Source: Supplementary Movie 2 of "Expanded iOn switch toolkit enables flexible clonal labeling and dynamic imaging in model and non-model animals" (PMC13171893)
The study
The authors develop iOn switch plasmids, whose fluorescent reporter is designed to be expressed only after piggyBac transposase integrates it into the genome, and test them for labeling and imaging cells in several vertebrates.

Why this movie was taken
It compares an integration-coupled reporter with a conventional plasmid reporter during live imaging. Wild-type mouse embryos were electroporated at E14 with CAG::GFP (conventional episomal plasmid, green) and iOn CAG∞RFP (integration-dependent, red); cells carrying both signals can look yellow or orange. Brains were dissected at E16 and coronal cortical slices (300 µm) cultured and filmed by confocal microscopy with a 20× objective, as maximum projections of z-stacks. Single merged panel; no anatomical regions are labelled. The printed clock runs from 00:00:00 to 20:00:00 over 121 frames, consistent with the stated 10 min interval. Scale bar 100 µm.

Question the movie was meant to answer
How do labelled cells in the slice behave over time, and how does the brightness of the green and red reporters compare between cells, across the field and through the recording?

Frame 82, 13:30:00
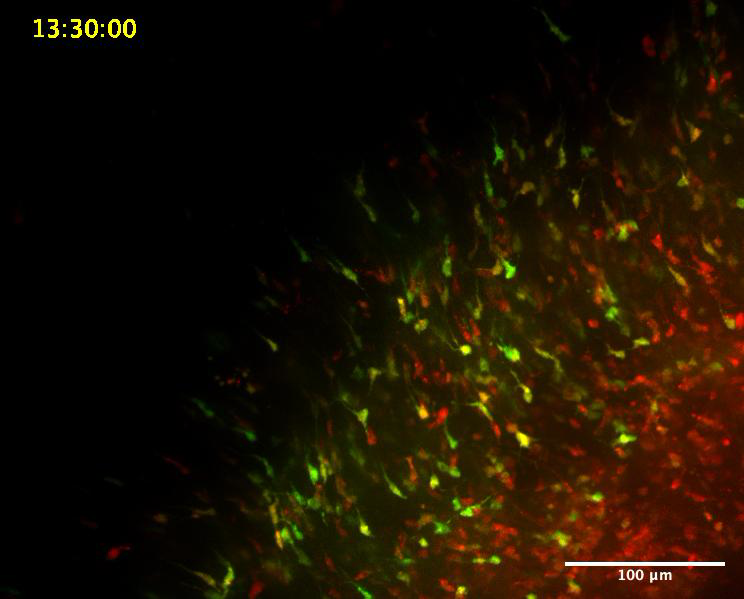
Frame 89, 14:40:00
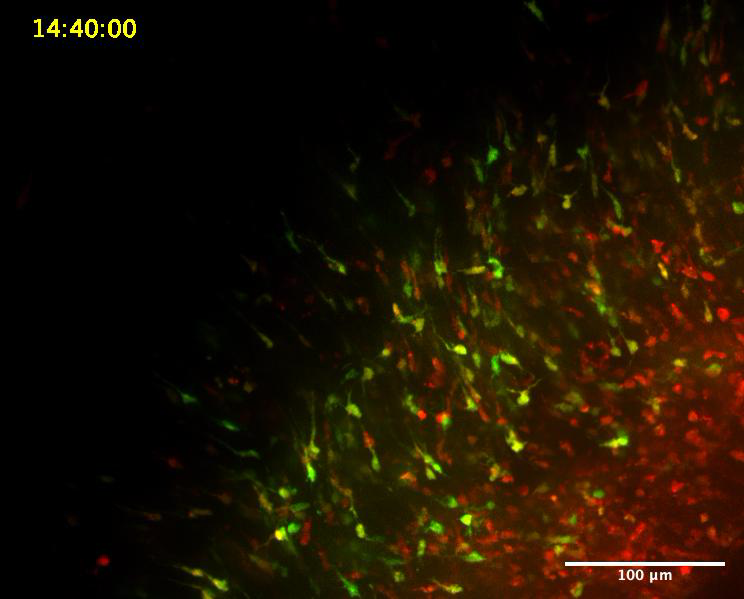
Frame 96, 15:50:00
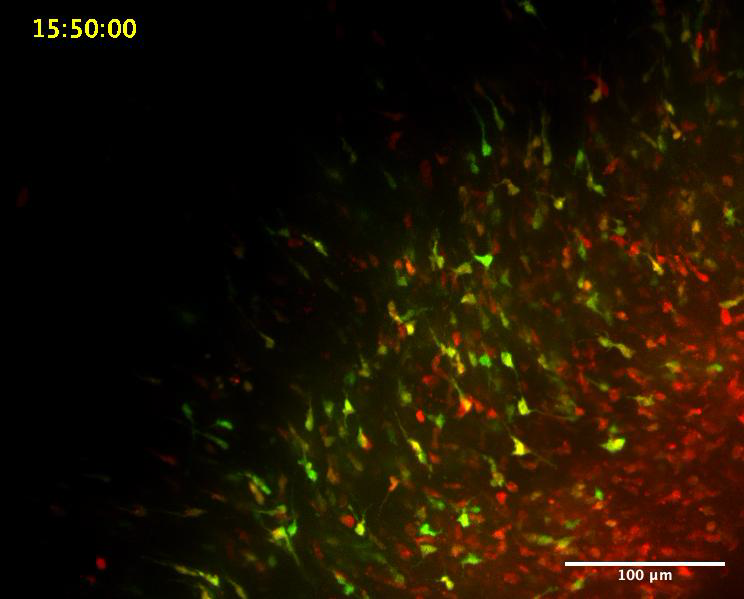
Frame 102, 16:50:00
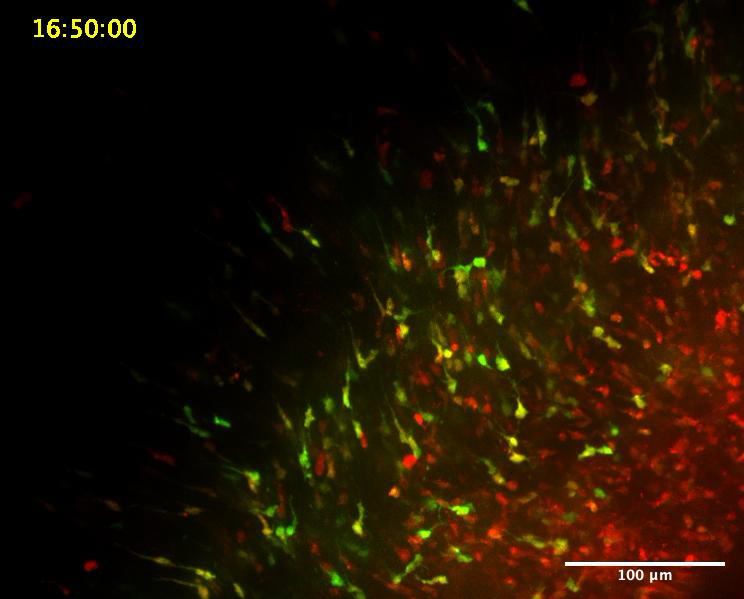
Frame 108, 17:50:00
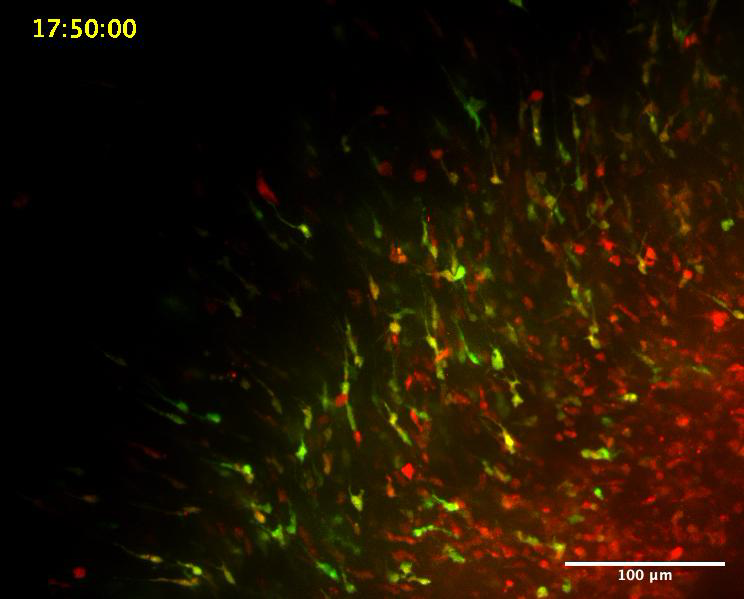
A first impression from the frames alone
Fast RFP-rich cells survey the tissue, reversing and pausing beside neurons. Seen: RFP-rich bodies cover 20-46 µm in under an hour, change from round to tailed shapes, stop beside spindles and turn back. Nearby young neurons step about 10 µm and then wait. Known: multipolar neurons are reported at 2-4 µm/h (PMC4231986), and in utero electroporation can increase activated microglia or macrophages (PMC5998590). Inference: these are probably a different cell class, either phagocytes carrying RFP or a fast electroporated lineage. If non-neuronal, they would inflate the count of 'integrated, GFP-diluted' cells.

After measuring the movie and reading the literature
Fast red roaming cells in a neuron-labelling movie
In a brain-slice movie made to follow young neurons, four clearly followed bright red cells with almost no green (and probably a fifth) crawl 36 to 55 micrometres in an hour, changing shape and sometimes turning back, which suggests, without proof, immune scavenger cells rather than migrating neurons.

What cannot be settled comes first: the movie has no immune-cell marker, so the identity of the red roaming cells is untested, and the one testable part of the 'surveying' idea failed. Contact with green cells was no more frequent than at random nearby positions in 0 of 3 cells.

What is seen is a second kind of mover among the migrating neurons. Four red bodies with almost no green, and probably a fifth, cover 36-55 µm in an hour. Cell A at the margin goes out, turns and returns, on a 101 µm path in under 4 h. Cell B travels 40 µm in 40 min, rounds up, goes back 23 µm at 164°, pauses, then passes a green-yellow pair. Cell C climbs 55 µm in an hour; probably the same cell later descends 42 µm. Cell F crosses the margin tangentially. Cell D, at frames 21-36, looks similar but comes up against another red cell, so its speed is less secure. Frame-to-frame image shifts are too small to explain these runs.

The behaviour belongs to a subset. With a wide gate, 15 of 157 red-only tracks and 0 of 150 green-rich tracks exceed 30 µm/h, but the red count is an upper bound: of the 12 fastest, 5 match cells seen by eye, 1 inspected was not a clear runner and 6 were not inspected. A strict gate shows no class difference. Green-rich cells reach 29 µm/h, and two of four neighbours of A reached 18-23 µm/h, so the gap is one of degree.

Phagocytes remain the best explanation (about 65%, inference), from amoeboid shape change and reversal in at least two cells, and from reports that electroporation raises amoeboid microglia and Cd45-high cells (PMC5998590). The bright even fill leaves a fast electroporated neural cell possible (about 25%). Cell A ends overlapping a small green-yellow body, but it is a projection and the green persists, so uptake and GFP loss are not shown.

The source paper's Fig. 5, text and supplement text do not discuss these cells; the review file addresses electroporation toxicity with chick data. The nearest opened paper, PMC6325556, already films microglia in electroporated cortical slices. What is left as new is modest: a few fast red cells that could be mistaken for integrated, plasmid-diluted neurons, about 4-5 against 80-100 red-only detections per frame. Iba1 staining of the filmed slice would decide.

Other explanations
1. Fast electroporated neural-lineage cell (interneuron, glial precursor, unusual locomoting neuron), about 25%. For: bright even fill, some tailed shapes; GFP-rich cells also reach 29 µm/h and two neighbours of A 18-23 µm/h, so the speed gap is one of degree. Against: rounding, reversal, no persistent leading process. Interneurons would not be expected from dorsal electroporation (established knowledge; target area not verified).
2. Linking of different cells at 10 min sampling, about 5% for A, B, C within each scored run and F; higher for D and for the join between C's two runs. For: 1 inspected fast automatic track had no clear runner, and an automatic track of B jumped. Against: A, C and F are isolated bodies visible in each frame of the runs scored.
3. Drift, focus or stage jumps, under 2%: shifts up to about 2.8 µm per frame are far below the runner steps. A's growth from 21 to about 80 µm² may be entry into the imaged depth.
4. Unlabelled phagocytes with red autofluorescence, about 3%: as bright as reporter-positive cells, so unlikely.
The 2-4 µm/h benchmark is verified for multipolar neurons (PMC4231986) but many visible cells are bipolar, so it is not a fair comparison alone.

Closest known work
Nearest: PMC6325556 (passages opened): electroporated CX3CR1-GFP cortical slices (Lyn-mCherry) filmed every 10 min for 10 h; microglia respond to plasmid DNA. Same: moving microglia among electroporated cells. Differs: microglia labelled genetically; reporter-positive microglia not reported in passages read.
PMC5998590 (passages opened): E14.5 electroporation raises amoeboid microglia and Cd45-high cells. Differs: fixed tissue with markers.
PMC8732885 (review, passages opened): bidirectional migration and phagocytosis by embryonic microglia; no speed found in passages read.
PMC4231986 (passages opened): multipolar neurons 2-4 µm/h.
PMC6961211 (abstract only): red-only signal when GFP is quenched in lysosomes. PMC10624656 (abstract only): microglial autofluorescence as confound.
Left as new: only the measured presence of 4 clear (5 probable) fast RFP-rich, GFP-poor cells in an iOn/episomal two-colour movie; their identity is untested.

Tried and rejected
1. RFP-only cells faster as a class: strict gate shows no excess of fast tracks. Rejected.
2. Stopping beside neurons: 0 of 3 cells above chance; low power. Not supported.
3. Engulfment and quenching by A: green still 90-112 at f119-121, overlap only in projection. Cannot tell.
4. Automatic seed track of B jumped to another cell; replaced by hand anchors with local centroids.
5. D's 45 µm/h may include a merge with another red cell near f29; D downgraded to probable.
6. Fast track in the deep red zone: no clear runner, so 15 above 30 µm/h is an upper bound.
7. Movie 1 as control: too coarse, different species and labels.
8. 'Neighbouring neurons stay still': 2 of 4 neighbours of A moved up to 18-23 µm/h. Withdrawn.

